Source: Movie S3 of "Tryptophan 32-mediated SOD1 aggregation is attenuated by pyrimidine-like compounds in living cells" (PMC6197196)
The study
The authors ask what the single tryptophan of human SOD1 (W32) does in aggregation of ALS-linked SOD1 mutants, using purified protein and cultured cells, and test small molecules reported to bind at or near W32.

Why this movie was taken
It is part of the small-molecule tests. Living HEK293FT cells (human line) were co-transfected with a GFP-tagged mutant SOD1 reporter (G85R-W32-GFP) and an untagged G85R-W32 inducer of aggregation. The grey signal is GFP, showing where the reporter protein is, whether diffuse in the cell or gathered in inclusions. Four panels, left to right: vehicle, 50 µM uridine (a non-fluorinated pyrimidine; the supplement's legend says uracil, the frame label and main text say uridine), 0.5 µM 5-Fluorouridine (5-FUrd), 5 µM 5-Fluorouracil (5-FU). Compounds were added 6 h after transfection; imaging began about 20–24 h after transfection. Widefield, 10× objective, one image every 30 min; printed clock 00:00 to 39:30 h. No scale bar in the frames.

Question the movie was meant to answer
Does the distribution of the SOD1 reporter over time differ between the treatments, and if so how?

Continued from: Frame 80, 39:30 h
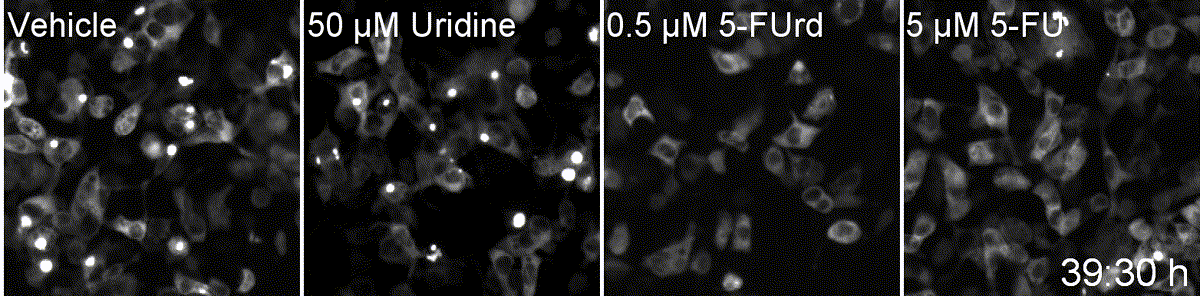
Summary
HEK293FT cells carrying misfolding-prone G85R SOD1 first hold it soluble, then convert one at a time. At 00:00 h, about a day after transfection, the reporter was mostly dim and diffuse, with rare foci, including one or two 5-FU cells. It accumulated over the next hours, with foci appearing in vehicle and further uridine cells from about 04:00 h and spreading from 06:30 h. In several cells, hours of soluble protein ended in condensation within 1 to 2 hours (vehicle, 16:00 to 17:00 h and 20:00 to 21:30 h; uridine, 25:30 to 26:30 h and 32:00 to 33:00 h), while one vehicle focus took about four hours to mature (28:00 to 32:30 h). The surrounding soluble signal sometimes vanished, as in the uridine cell at 26:30 h, and sometimes stayed. This fits stochastic nucleation followed by recruitment, with transport and contraction possibly contributing. A late vehicle change (35:00 to 38:00 h) looks more like an inclusion-bearing cell rounding up or dying. Most large inclusions persisted to 39:30 h, some after fragments came together. Most 5-FUrd and 5-FU cells kept diffuse, often perinuclear, reporter throughout, although one 5-FU cell gained puncta at 30:00 h that resolved into three coarse deposits by 34:30 h, and one 5-FUrd inclusion formed by 06:30 h and faded after 19:00 h.

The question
Yes, the distribution differs, and the movie shows this clearly for these four fields. By 39:30 h about 22 compact bright spots stand out in vehicle and 17 with uridine, against about 3 each under 5-FUrd and 5-FU, leaving out the areas under the printed text, which hide a few 5-FU deposits. Uridine at 50 µM resembles vehicle. The effect is a reduction or delay, not a complete block. It generalises only partly: there is one field per condition, spots are not cells, and the panels have different black levels (the uridine background is clipped). 5-FU is the stronger comparison: its cells began about as bright as vehicle cells and end covering a similar area, yet few aggregate. 5-FUrd began fainter and ends covering about half the vehicle area, though its cells end about as bright. This argues against simple loss of reporter, but the untagged inducer is invisible. In the paper's inducer movie (Movie S2), cells given empty vector instead of untagged G85R-W32 also form few inclusions over 19:30 h, so losing inducer could mimic the drugs. The movie cannot separate action near W32 from altered RNA metabolism, expression or proteostasis.

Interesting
1. A vacuolated vehicle cell stays bright and diffuse without an inclusion while neighbours convert. It may lack enough untagged inducer, or vacuolation may reflect a stress state that resists nucleation. The observation is fairly secure; the cause is a guess. Test with a separately labelled inducer plus ER and lysosome markers.

2. Inclusions differ in how far they deplete soluble reporter. The uridine cell at 26:30 h loses its cytoplasmic ring, but the vehicle cell that converted at 21:30 h and the upper-edge 5-FU cell with three deposits both keep bright cytoplasm. Continued synthesis, or a soluble fraction that cannot join, could explain this, and it need not be a drug effect. Confidence is moderate, since overlap is possible in widefield. Test by confocal tracking of total and soluble reporter per cell, with FRAP and a synthesis block.

3. Some 5-FUrd cells form bright caps that disperse, as the left-edge cell did between 32:30 and 34:30 h. This could be shape change or reversible assembly before stable nucleation. I favour shape change, moderately. Test with a co-expressed inert fluorescent protein: only selective SOD1 enrichment would support assembly.

